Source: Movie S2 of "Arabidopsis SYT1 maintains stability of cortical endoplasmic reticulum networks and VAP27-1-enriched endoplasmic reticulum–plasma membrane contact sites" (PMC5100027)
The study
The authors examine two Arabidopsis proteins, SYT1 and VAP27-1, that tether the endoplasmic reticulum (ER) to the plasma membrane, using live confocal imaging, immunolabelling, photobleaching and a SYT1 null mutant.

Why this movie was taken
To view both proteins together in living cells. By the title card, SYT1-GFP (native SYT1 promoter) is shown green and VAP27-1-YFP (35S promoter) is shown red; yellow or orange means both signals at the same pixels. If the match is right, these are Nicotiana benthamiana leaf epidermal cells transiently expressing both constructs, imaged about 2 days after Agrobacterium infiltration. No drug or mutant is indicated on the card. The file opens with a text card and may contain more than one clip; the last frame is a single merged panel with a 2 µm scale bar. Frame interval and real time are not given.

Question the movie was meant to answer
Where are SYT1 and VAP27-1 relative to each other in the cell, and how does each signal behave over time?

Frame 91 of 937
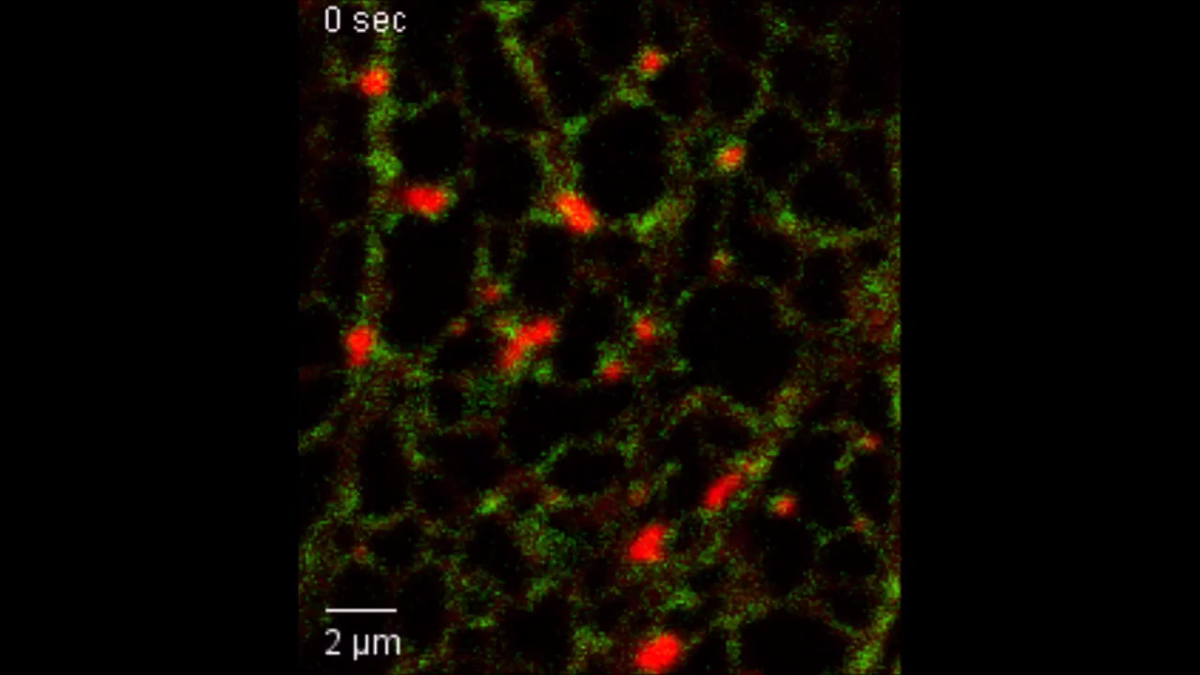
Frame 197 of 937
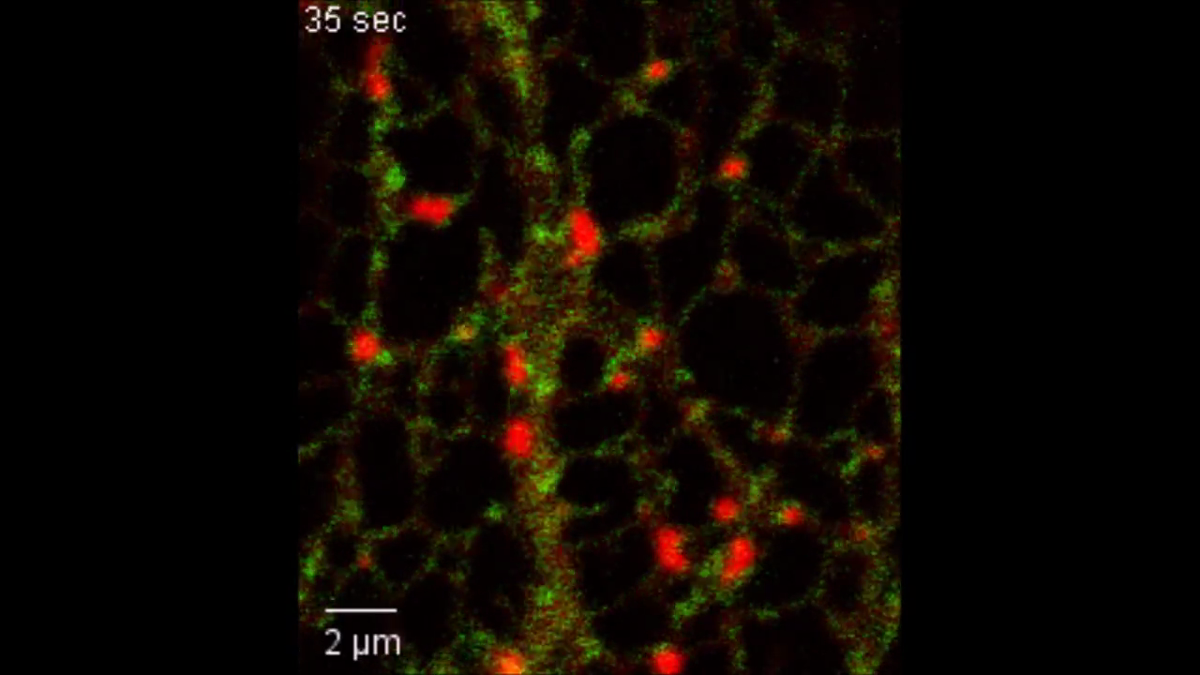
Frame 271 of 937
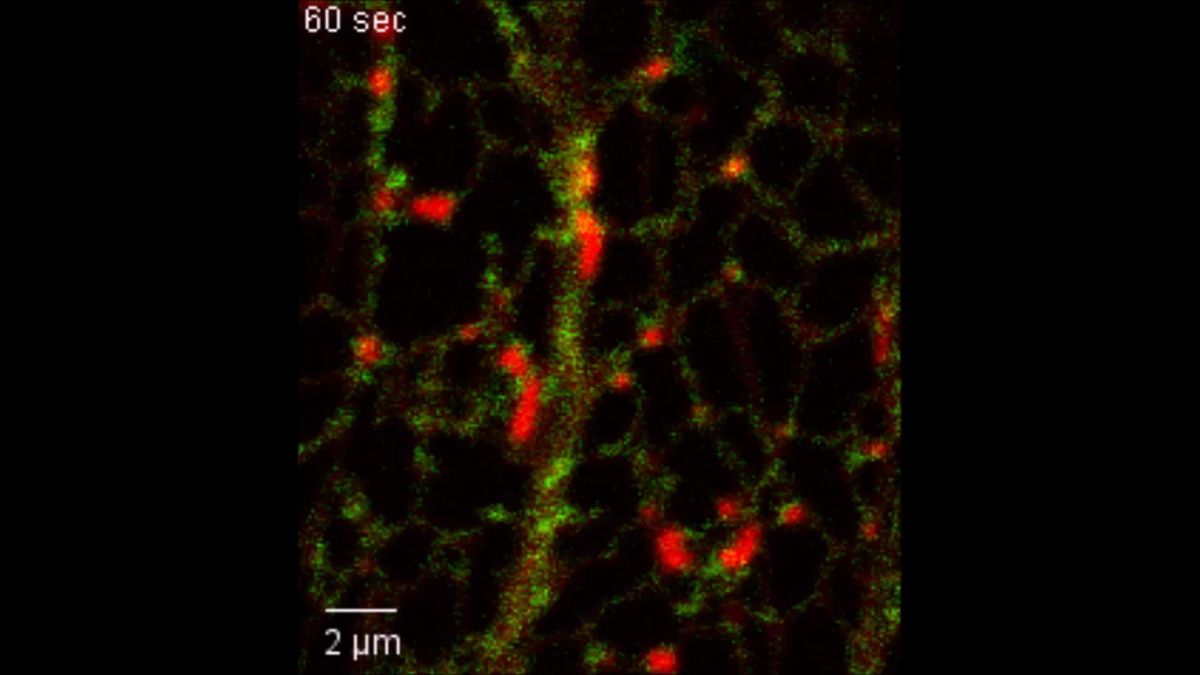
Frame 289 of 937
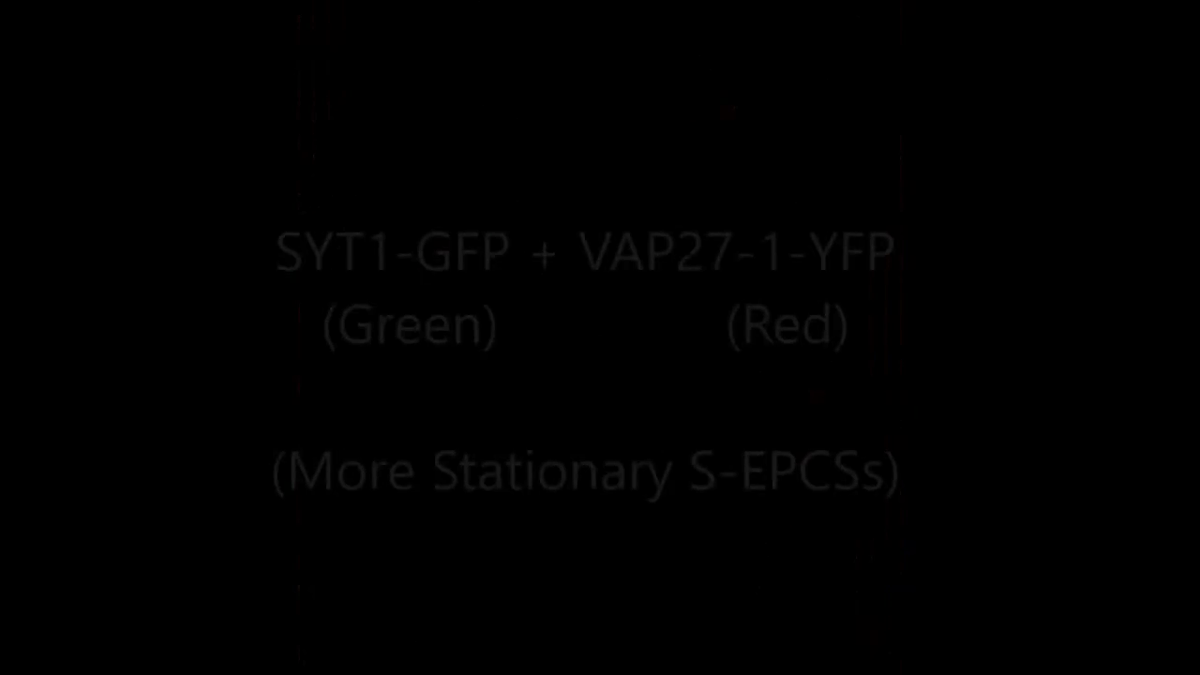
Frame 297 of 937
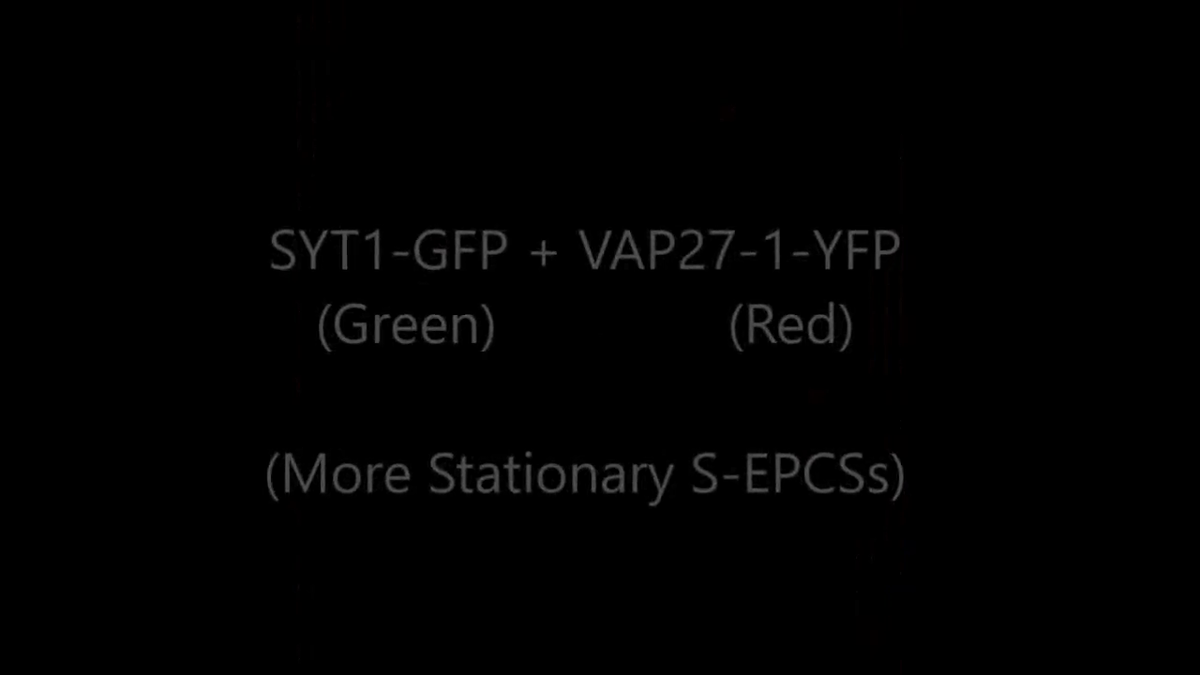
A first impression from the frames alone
A large VAP27-1 patch is stretched and divided beside a passing ER strand, then its halves draw together again. Seen: a compact central cluster at 10 s is elongated along the strand by 20 s, forms two pieces by 30 s, and the pieces nearly touch again at 60 s after the strand has narrowed and shifted away. Known: plant ER strands are driven mainly by actin and myosin. Inference: the patch behaves as a deformable, cohesive membrane domain, with a force or affinity that brings halves back, and not as a rigid anchor. Recoil of stretched membrane, or two patches already present in the cluster, are alternatives.

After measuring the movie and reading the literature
Membrane contact patch splits beside moving ER strand
In one leaf cell, 2 of 11 patches rich in the tethering protein VAP27-1 were drawn out and parted into two beside ER strands; in 1 of those 2 the pieces came close again, but without fully fusing and with more signal than before, so an attraction between halves is not shown.

The cause could not be tested: this movie has no actin label, no inhibitor, one optical plane and 5 s steps. What can be said is what two patches did.

VAP27-1 is an ER protein that gathers in bright patches thought to hold the ER to the plasma membrane. The clip has 13 distinct images. At the start I count 11 red patches above a fixed size. In 2 of 11 I saw a patch stretch along an ER strand and become two, both between 20 and 25 s.

The central patch lengthens from 1.2-1.5 to 2.1 µm, then parts. Peaks reach 2.17 µm apart at 35 s and stand 1.5 µm apart from 50 s. The dip between them recovers only to 0.60 of the dimmer peak. The upper piece stays; the lower one moves away, then lengthens upward while its bottom edge also rises about 0.5 µm. Background-corrected red goes from 184-230 units at 20-30 s to 334 at 60 s. Conserved halves rejoining would not give that. The second patch, lower right, sends one piece about 3.8 µm away, and it does not return. So 1 of 2 splits was followed by approach.

Several measurements go against a tidy story. The central patch was already two-lobed at 0-10 s, so two adjoining patches may have been pulled apart. The approach was complete by 50 s while the nearby ER still looked broad, and the strand peak moved only about 0.2 µm, so release by the strand is weakly supported. Another strand-side patch also gained signal without a clear split, and one patch lost more than half. Some neighbours shifted 0.7-0.8 µm, in different directions. In the only comparable other movie, 0 of 4 Col-0 patches split, though species and expression differ. I did not score which of the other 9 patches touched strands.

My reading, at about 60%, is that moving ER deforms and partitions these domains and adds VAP27-1 to them. Actin-myosin as the motor is inference from established plant ER biology (PMC4033215). An attraction between halves is not supported.

The paper already says that ER movement destabilises these sites and counts motile ones. Fig. 2A appears to show this field near 20 s with the patch elongated, unremarked. Division is not described in what I read; several figures were read only as legends. This is a modest new case of a known kind, from one overexpressing cell. Faster, multi-depth imaging at native expression would decide the origin of the pieces.

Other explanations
1. Two adjoining patches from the start, pulled apart (about 45% as a contributing condition; overlaps the best explanation). For: two-lobed fits at 0-10 s, dip 0.83 at 5 s. Against: one smooth object at 15 s; near the resolution limit.
2. The second piece arrives along the strand or from another depth (about 20%; higher for the later signal gain). For: red bodies travel on strands, including one that comes down to the (583,235) patch at 50-60 s, and signal climbs after 30 s. Against: a continuous rod at 20 s points to where the second piece appears.
3. Recoil or cohesion (about 15%). For: separation falls from 2.17 to 1.50 µm, and the lower edge does move up about 0.5 µm. Against: the piece lengthens; signal gain; no return in the second event; approach not clearly tied to strand release.
4. Drift, focus, brightness, splicing (under 5% for the split). Patches do shift: about 0.7-0.8 µm for (648,545) and the top patch, about 0.2-0.3 µm for others, in different directions, so no single drift explains a split. Focus change may contribute to the signal rise.
5. Overexpression or tag effects: cannot be tested here.

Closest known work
Nearest opened: PMC5100027 (source). Same field; motile V-EPCSs and ER remodelling reported. Left as new: two patches stretched and divided beside strands, with one partial re-approach.
PMC4033215 (opened, passages): tobacco ER remodelling, myosins, persistent possible anchor sites; no VAP27-1 patches.
PMC12127668 (opened, passages): NET/VAP27 review; overexpression enlarges contact area; no splitting in the passages.
PMC6355705 and PMC6853982 (opened, passages): plant contact sites and VAP27-1; no splitting in the passages.
PMC5069484 and PMC6408583 (opened, passages): animal junctions that enlarge or rearrange; no strand-driven division found in the passages.
PMC7337092 (abstract only): cytoskeleton-dependent rearrangement of SYT1/SYT5 sites.
Wang et al. 2014 and 2016, primary VAP27/NET3C papers: not opened.

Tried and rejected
Repeated or spliced frames: 13 distinct images, so not an artefact of repeats. Saturation: 0-8%. Rigid drift: patches shift by different amounts and directions; my first draft wrongly said neighbours barely move. Conserved halves that fuse: rejected by signal rise and remaining dip. My first draft also wrongly called all other patches flat: the strand-side (583,235) patch rises too. Signal across the second split is not a clean conservation test: thresholded pieces run 260, 283, 301, 249, 323 from 15 to 35 s, and the corrected region (315, 372, 398, 361, 410) includes part of a neighbour. Searches 19, 20, 25-27, 30-32 found no report of splitting plant contact sites, in open titles and abstracts only.

